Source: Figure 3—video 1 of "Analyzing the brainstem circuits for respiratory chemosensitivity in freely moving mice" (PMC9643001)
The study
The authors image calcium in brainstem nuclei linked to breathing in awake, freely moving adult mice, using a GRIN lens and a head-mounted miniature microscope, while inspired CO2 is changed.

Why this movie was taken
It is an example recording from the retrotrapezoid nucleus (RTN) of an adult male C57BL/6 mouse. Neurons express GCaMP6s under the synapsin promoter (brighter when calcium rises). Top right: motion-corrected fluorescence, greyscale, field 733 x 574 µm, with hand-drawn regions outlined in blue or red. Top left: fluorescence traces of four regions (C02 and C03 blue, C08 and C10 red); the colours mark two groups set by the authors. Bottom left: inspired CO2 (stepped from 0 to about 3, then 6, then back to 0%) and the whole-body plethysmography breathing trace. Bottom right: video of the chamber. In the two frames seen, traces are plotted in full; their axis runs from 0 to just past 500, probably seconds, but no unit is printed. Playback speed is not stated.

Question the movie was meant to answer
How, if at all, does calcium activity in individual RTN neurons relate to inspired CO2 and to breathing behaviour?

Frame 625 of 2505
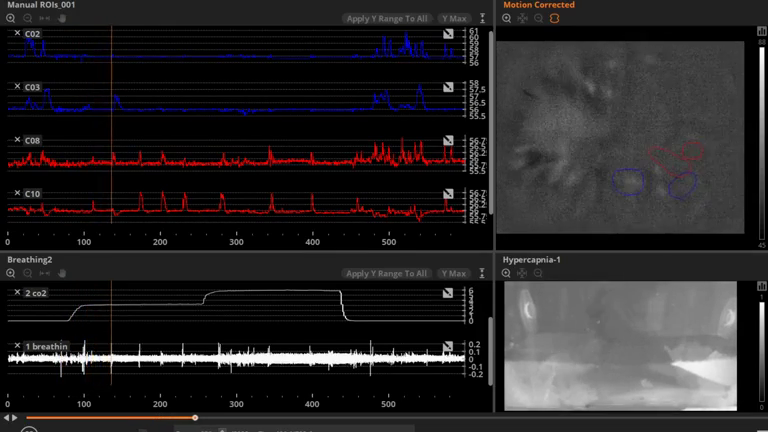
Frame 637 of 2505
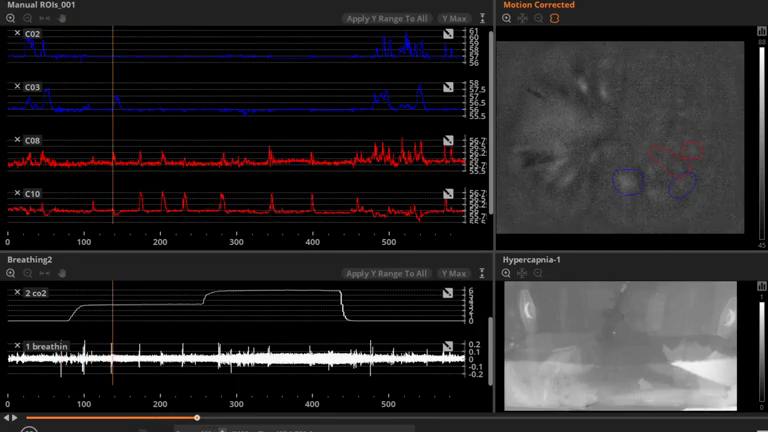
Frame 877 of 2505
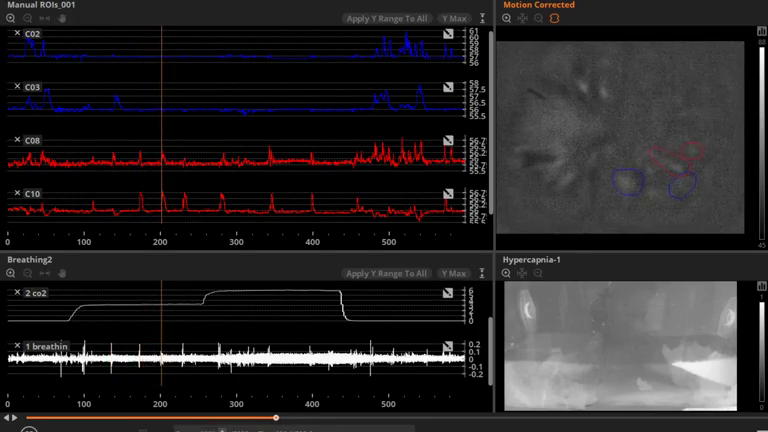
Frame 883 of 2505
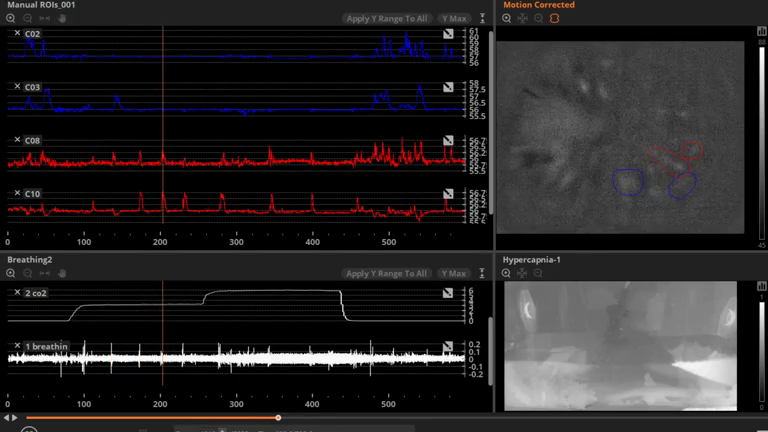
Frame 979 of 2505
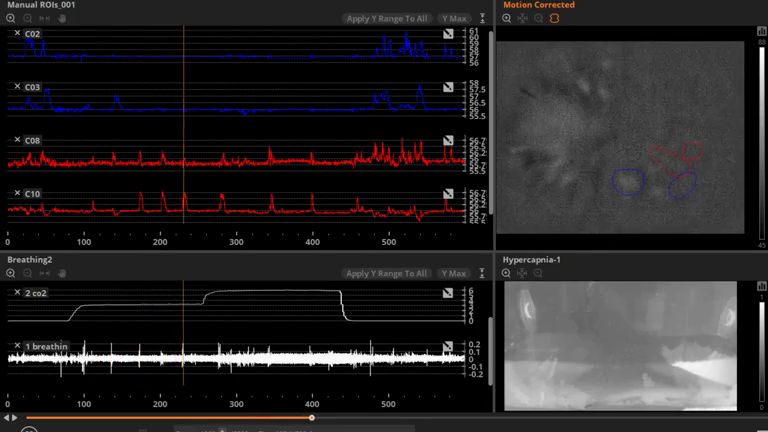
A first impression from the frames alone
Breathing deflections that recruit a cell seem to recruit either C10 or C03, not both, while C08 can join either. Seen: the deflections near 171, 200, 229, 276, 342, 397 and 457 are accompanied by C10 bursts with C03 flat. The deflections near 136 and 475 are instead followed within about 3 s by a C03 rise (oval soma bright at frame 644, both C03 and C02 bright at 1931), with C08 active and no C10 burst. Inference: outwardly similar deflections may be two kinds of event, for example a sigh with arousal versus a sigh opening a calm active bout, or the two cells may receive opposing drive. Caution: processing darkens tissue beside a bright neighbour and could mask a weak C10 response. Only two events are of the C03 type.

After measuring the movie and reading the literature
Two neighbouring breathing-area cells fire at different moments
In one mouse, a brainstem cell linked to sniffing and a neighbour that high CO2 silences joined different large breathing deflections (6 and 2 of 16, none shared), but chance alone would give no sharing about four times in ten.

Two tests the claim needs could not be run: other animals, because none of the five other movies shows such a cell pair (0 of 5), and breath type, because plotted breathing is too coarse to recognise a sigh. The test of exclusivity against chance came out against the claim.

The movie shows neurons in a mouse brainstem nucleus that helps adjust breathing to CO2. The first reader noticed that large breathing deflections seemed to recruit one of two touching cells, C10 or C03, never both. The pairings are real. Of 16 deflections, C10 joins six, C03 two, both none and neither eight. With independent pairing, no overlap would occur 37.5% of the time, and 40% within CO2 levels.

Spatial filtering did not hide full C10 bursts. C10's far lobe lies outside C03's dark halo. It rises 7.0-9.4 SD at six strong bursts but stays at background at 141, 479 and 489 s. Responses as weak as that at 112 s would be missed. The apparent C10 dips follow C03 with a fixed slope in four of four episodes, so they are best read as processing, not inhibition.

C03 is silent from about 150 to 478 s, the stretch holding all six counted C10 events, as expected of a cell suppressed by CO2. It also starts at 536 s, 30 s after any detected deflection. C10 bursts with another CO2-inhibited cell, C02, near 573 s. A C10-shaped streak beside bright C03 at 540 s suggests overlap, but 4% of control patches were as bright.

Some measurements speak against this ordinary reading. In 3% CO2 the 135 s deflection is followed by C03 and the 172 s one by C10, so CO2 level is not the whole answer. Deflection depth may matter: among five deep ones C10 joins none and C03 two, with a borderline third; among eleven shallower ones C10 joins six and C03 none (post hoc p 0.058 and 0.083, or 0.018 with the borderline event). Three of the five deep ones recruit neither cell by the set threshold.

The source paper plots these traces in Figure 3A and already classes C03 as CO2-inhibited and C10 as sniff-coding. Figure 1E appears to treat the 475 s excursion as movement (my matching). All three sniff cells come from one mouse.

Seen: different timing of two cells in one recording. Untested: opposing drive, sigh, arousal. I conclude (inference) that two known response types joined few deflections, without evidence of mutual exclusion. Interest is low.

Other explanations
1. Two kinds of breathing event (about 25%). For: of 5 deflections at least 10 px deep, C10 joins 0 and C03 2; of 11 shallower ones, C10 joins 6 and C03 0. One-tailed p = 0.058 (C10) and 0.083 (C03), or 0.018 for C03 if the borderline 98 s event counts, when 3 of 5 C03 onsets would follow deflections (p = 0.035). All post hoc. Against: 3 of the 5 deep deflections recruit neither by the set threshold. Chamber motion is modest at 136 and 474 s but also at 172 and 229 s. Figure 1E appears to show the C02 trace of this recording and marks what looks like the 475 s excursion as movement without fluorescence (my matching by shape), so it may be movement.
2. Opposing drive (about 5%). Against: dips match a filter halo; 573 s pairs C10 with another inhibited cell. Not excluded for C03 itself.
3. Full C10 bursts hidden by the halo (under 5%). Far lobe flat at 141, 479 and 489 s. Weak responses not excluded.
4. One displaced cell under both outlines: excluded by distinct shapes and positions.
5. Movement makes the signals: displacement is visible at 136 and 476 s, but C03's own shape stays bright for seconds afterwards. Unlikely.

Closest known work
PMC9643001 (source, passages and figures opened): same cells and traces, already split into CO2-inhibited and sniff-coding. Left over: only which deflections each cell joins, which is not beyond chance here. PMC10773801 (passages opened): same approach in epileptic mice, repeats the inhibited category; word search gave no sniff-cell passage and no exclusivity. PMC12187131 (passages opened): stimulating parafacial NMB or GRP neurons evokes sighs; passages read do not record RTN cells at sighs versus sniffs. PMC4596094 (not opened, abstract start): model of sigh and eupnea subpopulations.

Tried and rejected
My first idea, that CO2 level explains the separation, was weakened: stratifying gave 0.40 against 0.375. My first reading of 540 s as clear co-activation was weakened by control patches (4% as high). Template demixing carried halo and slow shifts; far lobe used instead. An earlier chance test using 2 of 3 chosen C03 onsets (p 0.07) is replaced by 2 of 5 (p 0.20). Trace correlations in other movies: a check had a masking error; the repeat lost too many points in three movies. GFP-control traces correlate from -0.49 to +0.60 without calcium sensing, so a negative correlation alone means little. Chamber motion did not separate event types.

